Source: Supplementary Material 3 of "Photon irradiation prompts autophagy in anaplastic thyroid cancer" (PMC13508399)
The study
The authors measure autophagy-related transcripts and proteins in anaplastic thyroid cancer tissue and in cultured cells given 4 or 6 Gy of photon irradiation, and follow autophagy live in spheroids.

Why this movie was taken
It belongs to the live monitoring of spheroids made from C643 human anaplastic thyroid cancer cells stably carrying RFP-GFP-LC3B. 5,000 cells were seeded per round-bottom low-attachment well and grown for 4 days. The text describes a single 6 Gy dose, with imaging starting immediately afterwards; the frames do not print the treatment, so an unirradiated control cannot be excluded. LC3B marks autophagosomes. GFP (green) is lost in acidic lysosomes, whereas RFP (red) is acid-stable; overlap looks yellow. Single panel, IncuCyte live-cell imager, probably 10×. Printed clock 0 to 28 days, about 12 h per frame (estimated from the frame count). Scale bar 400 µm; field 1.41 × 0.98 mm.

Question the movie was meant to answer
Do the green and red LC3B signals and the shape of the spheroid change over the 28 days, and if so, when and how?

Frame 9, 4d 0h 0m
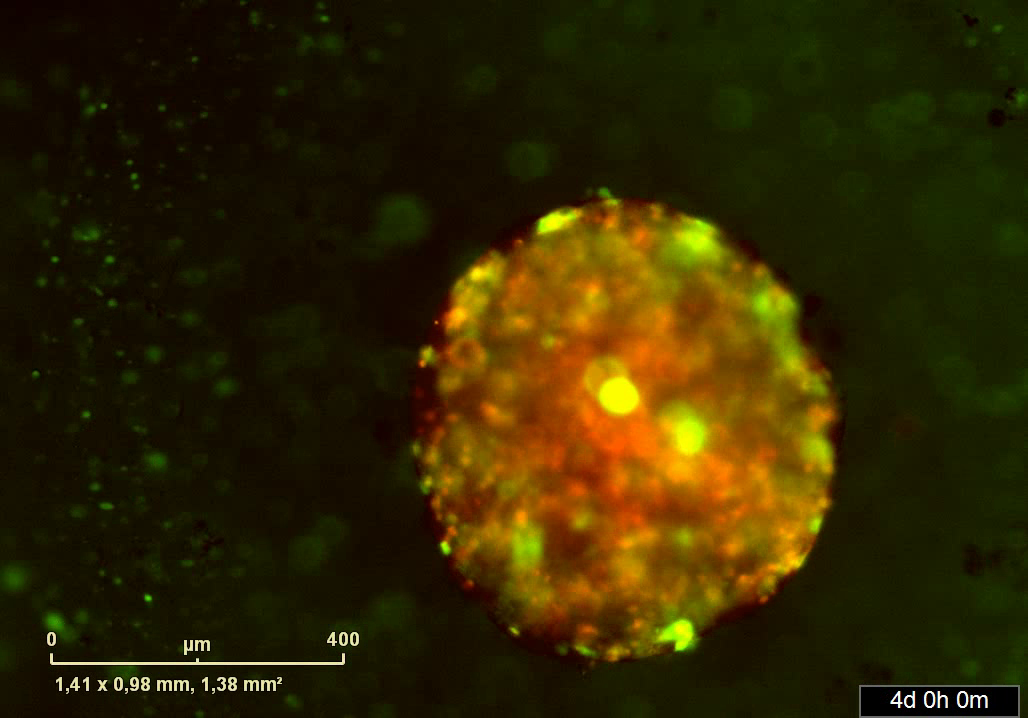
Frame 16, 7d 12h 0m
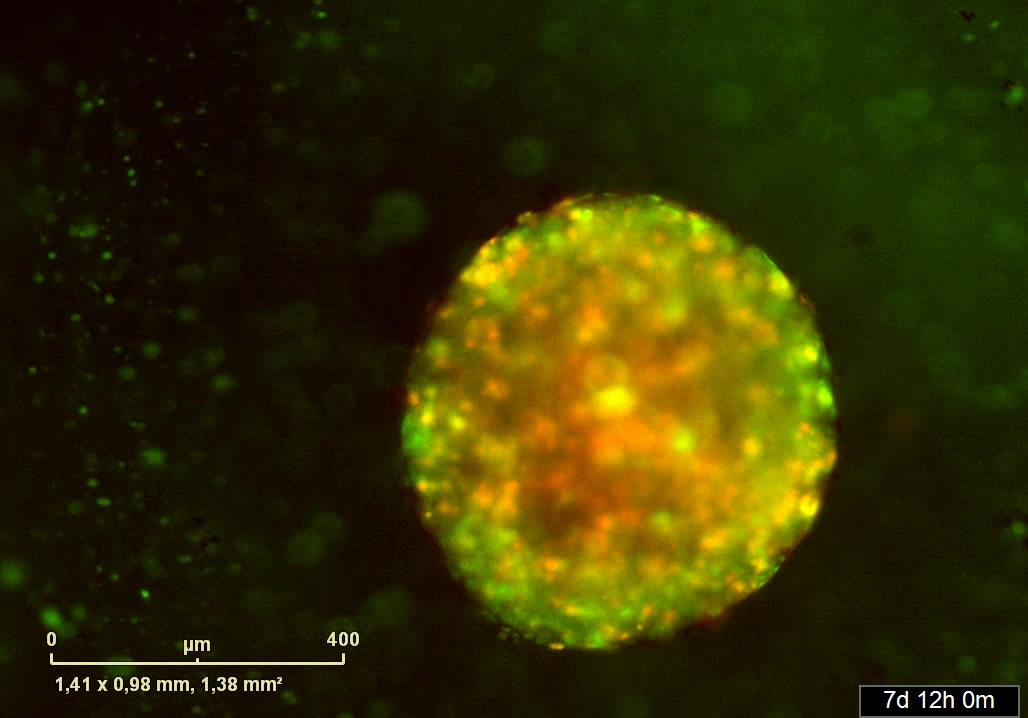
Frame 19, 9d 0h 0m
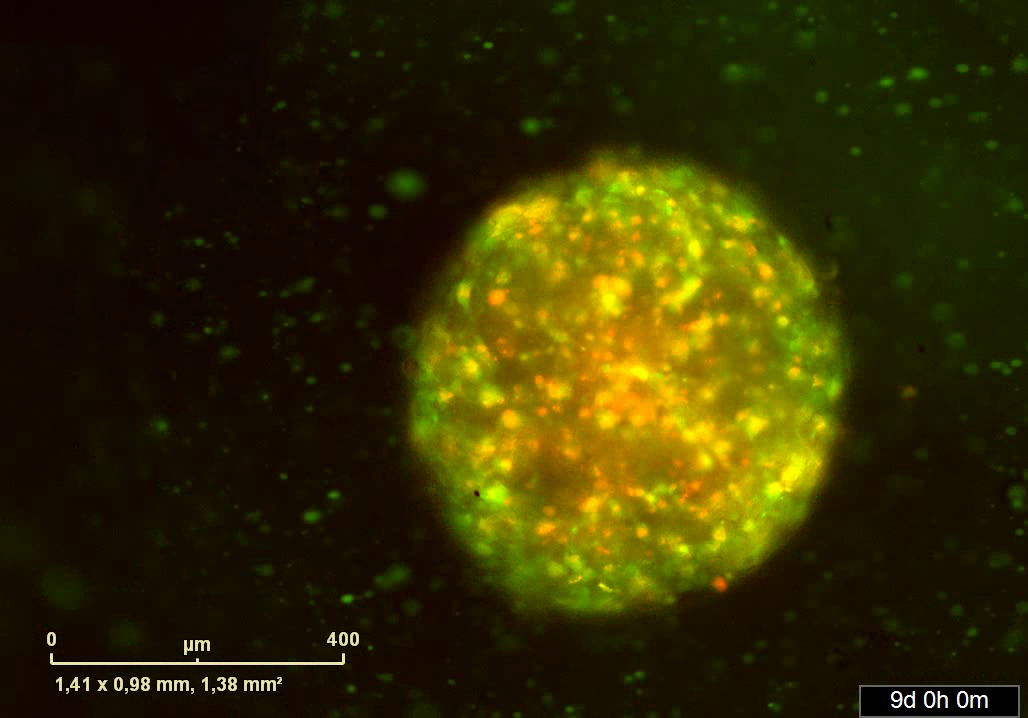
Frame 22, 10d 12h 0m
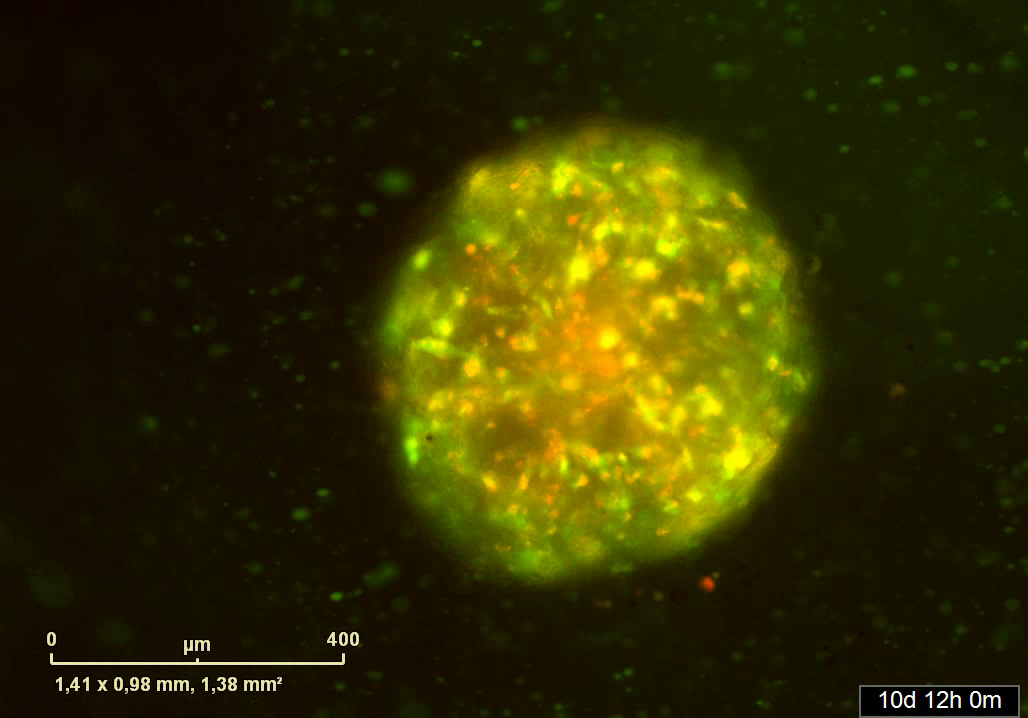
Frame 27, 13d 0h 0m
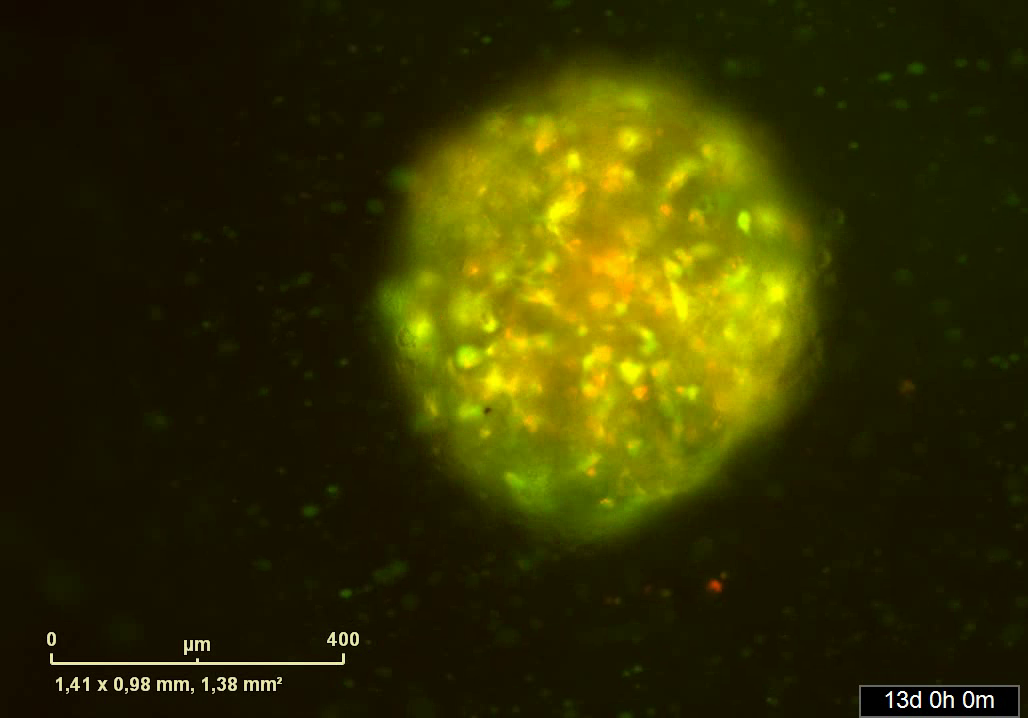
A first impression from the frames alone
GFP returns while RFP barely rises, as acid loss from existing reporter would produce. From day 5 GFP comes back at all depths while RFP stays nearly level by the earlier estimates. The tandem tag makes GFP and RFP together, so fresh reporter should raise both unless RFP is cleared at a matching rate. GFP recovery alone fits existing GFP being relieved of acid quenching, through lysosomal neutralisation or leakage, or in dying cells that lose their pH gradient. The background assumes only that GFP loss means acid, and does not consider that GFP regain may be a failure of acidity rather than less autophagy. Mild RFP saturation or per-frame scaling could hide an RFP rise.

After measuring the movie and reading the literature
Steady red signal is probably a display effect
In this movie of one tumour spheroid the green autophagy signal does come back after day 4.5, but the apparently unchanging red signal is probably produced by frame-by-frame brightness adjustment, and measured against fixed background specks the red roughly doubles by days 14-16, so steady red cannot be used as evidence that lysosomes lost their acid.

The tests that would settle this, unscaled images, a pH measurement and a synthesis block, are not possible here, and there is one spheroid with no control.

The tandem LC3 reporter loses its green signal for four and a half days and regains it. Displayed green falls from 139 to 87 and climbs to 162 by day 16, while displayed red stays within 152-161. Recovery starts at the surface: rim-to-core G/R rises from 1.26 to 1.70 by day 7.5, then declines as the interior catches up. The first reader described the pixels correctly.

The weak point is the steady red. Fixed specks on the plate should keep their brightness if the display is constant. Compared with days 6-7.5, all 78 specks are dimmer, in both channels, in each of four matched frames from days 14-16, and nearly all are dimmer at day 0.5. Diffuse background gradient, row texture and the green floor share this slow course. The simplest common cause, inferred at about 75%, is contrast scaling of each frame: when the spheroid dims, everything is brightened.

Dividing spheroid red by four background references gives a rise of 2.1- to 4.8-fold from days 4.5-7.5 to days 14-16; four of four late frames exceed all seven early ones each time. A second focal plane gives about twofold over days 9-15.5. The finding's own refutation, red rising with green, is thus probably met later on, although green rises more.

Some measurements oppose this. Step by step over frames 3-16 the specks do not follow the gradient (rho -0.21) or red texture (-0.25). Specks do not share one factor, and red and green specks lose different amounts. The zero-lag texture test favoured a sensor pattern in four of five red pairs but no green pair. True fading of specks is therefore possible, about 25%.

Between days 4.5 and 7.5 red is flat within error, 0.81-1.20 depending on the reference, while green recovers about 1.6-fold. That part stands. It fits acid loss, but equally slower delivery to lysosomes while old red is degraded. The location of recovery does not decide: its relation to earlier red changes sign with the adjustment used.

Green regain by neutralisation is known, nearest in PMC9174056. The paper reports both colours rising daily and merging after day 6, without acidity; Figure 5 was unavailable. What remains is a caution about display scaling, not a mechanism.

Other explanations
1. Acid loss from pre-existing reporter (first reader), about 20% as main cause. For: days 4.5-7.5, green up about 1.6-fold with red flat within error; G/R ends higher than it began. Against: red probably rises later; green returns first at the rim, not in the red-rich core; depth-adjusted correlation of green gain with day-4.5 red is -0.10 to -0.23 (frames 13-16), but it becomes +0.2 to +0.3 after adjusting for starting green, so this does not exclude it.
2. Display constant, background specks and medium truly brightened and then dimmed, about 25%. For: the step-by-step disagreement and unequal speck factors. Against: gradient, texture and green floor share the slow course.
3. Slower lysosomal delivery while old red is degraded: fits days 4.5-7.5 equally well and is not separable from the best explanation.
4. Focus change, about 10% as main cause: focus jumps at frames 17-19, but recovery is present in frames 10-16 and comparisons were made within a plane.
5. Dying cells losing the pH gradient, about 10%: untested; rim-first order argues mildly against a dying core.
Rivals 1, 3 and 5 concern the biology, 2 and 4 the measurement, so the figures do not sum to one.

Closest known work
Nearest: PMC9174056 (opened, passages): mRFP-eGFP-LC3 in mouse neurons; eGFP is quenched below pH 6, chloroquine turns vesicles yellow, and poorly acidified autolysosomes would be misread as autophagosomes. Same: the principle the first reader invokes. Differs: neurons, lysosome co-label, no irradiation or spheroid.
PMC4207750 (opened, passages): EGFP in tandem LC3 still fluoresces at pH 5.5-6.5; pHluorin green returned when buffer went from pH 5.5 to 7.0. Same: green regain from pH alone. Differs: fixed monolayer cells.
PMC10334832 (opened, passages): mRFP-GFP-LC3 in irradiated glioblastoma cells, more autolysosomes at 4-8 h. Differs: hours, monolayer, no late green return.
PMC8551752, PMC12786279, PMC12079514: search results only, not opened.
Left as new: no mechanism; only the dip and rim-first green return in one spheroid, which I did not find described, and a caution about display scaling.

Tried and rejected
First debris script crashed, rerun in a check. The registered half of a check failed (zero shift, red correlation near 0) and was discarded; redone in a check. Local green change follows local red change (0.60-0.69), but pairs before recovery give 0.47-0.68, so moving cells explain it and it is not evidence of fresh reporter. The sensor-texture test at zero lag is inconclusive. Step-by-step agreement of the references failed. Right-field debris and mismatched focal planes correlated poorly and were not used. Saturation as cause of flat red was rejected. My earlier wording that red falls to 73 by day 7.5 is withdrawn: other references give no fall.

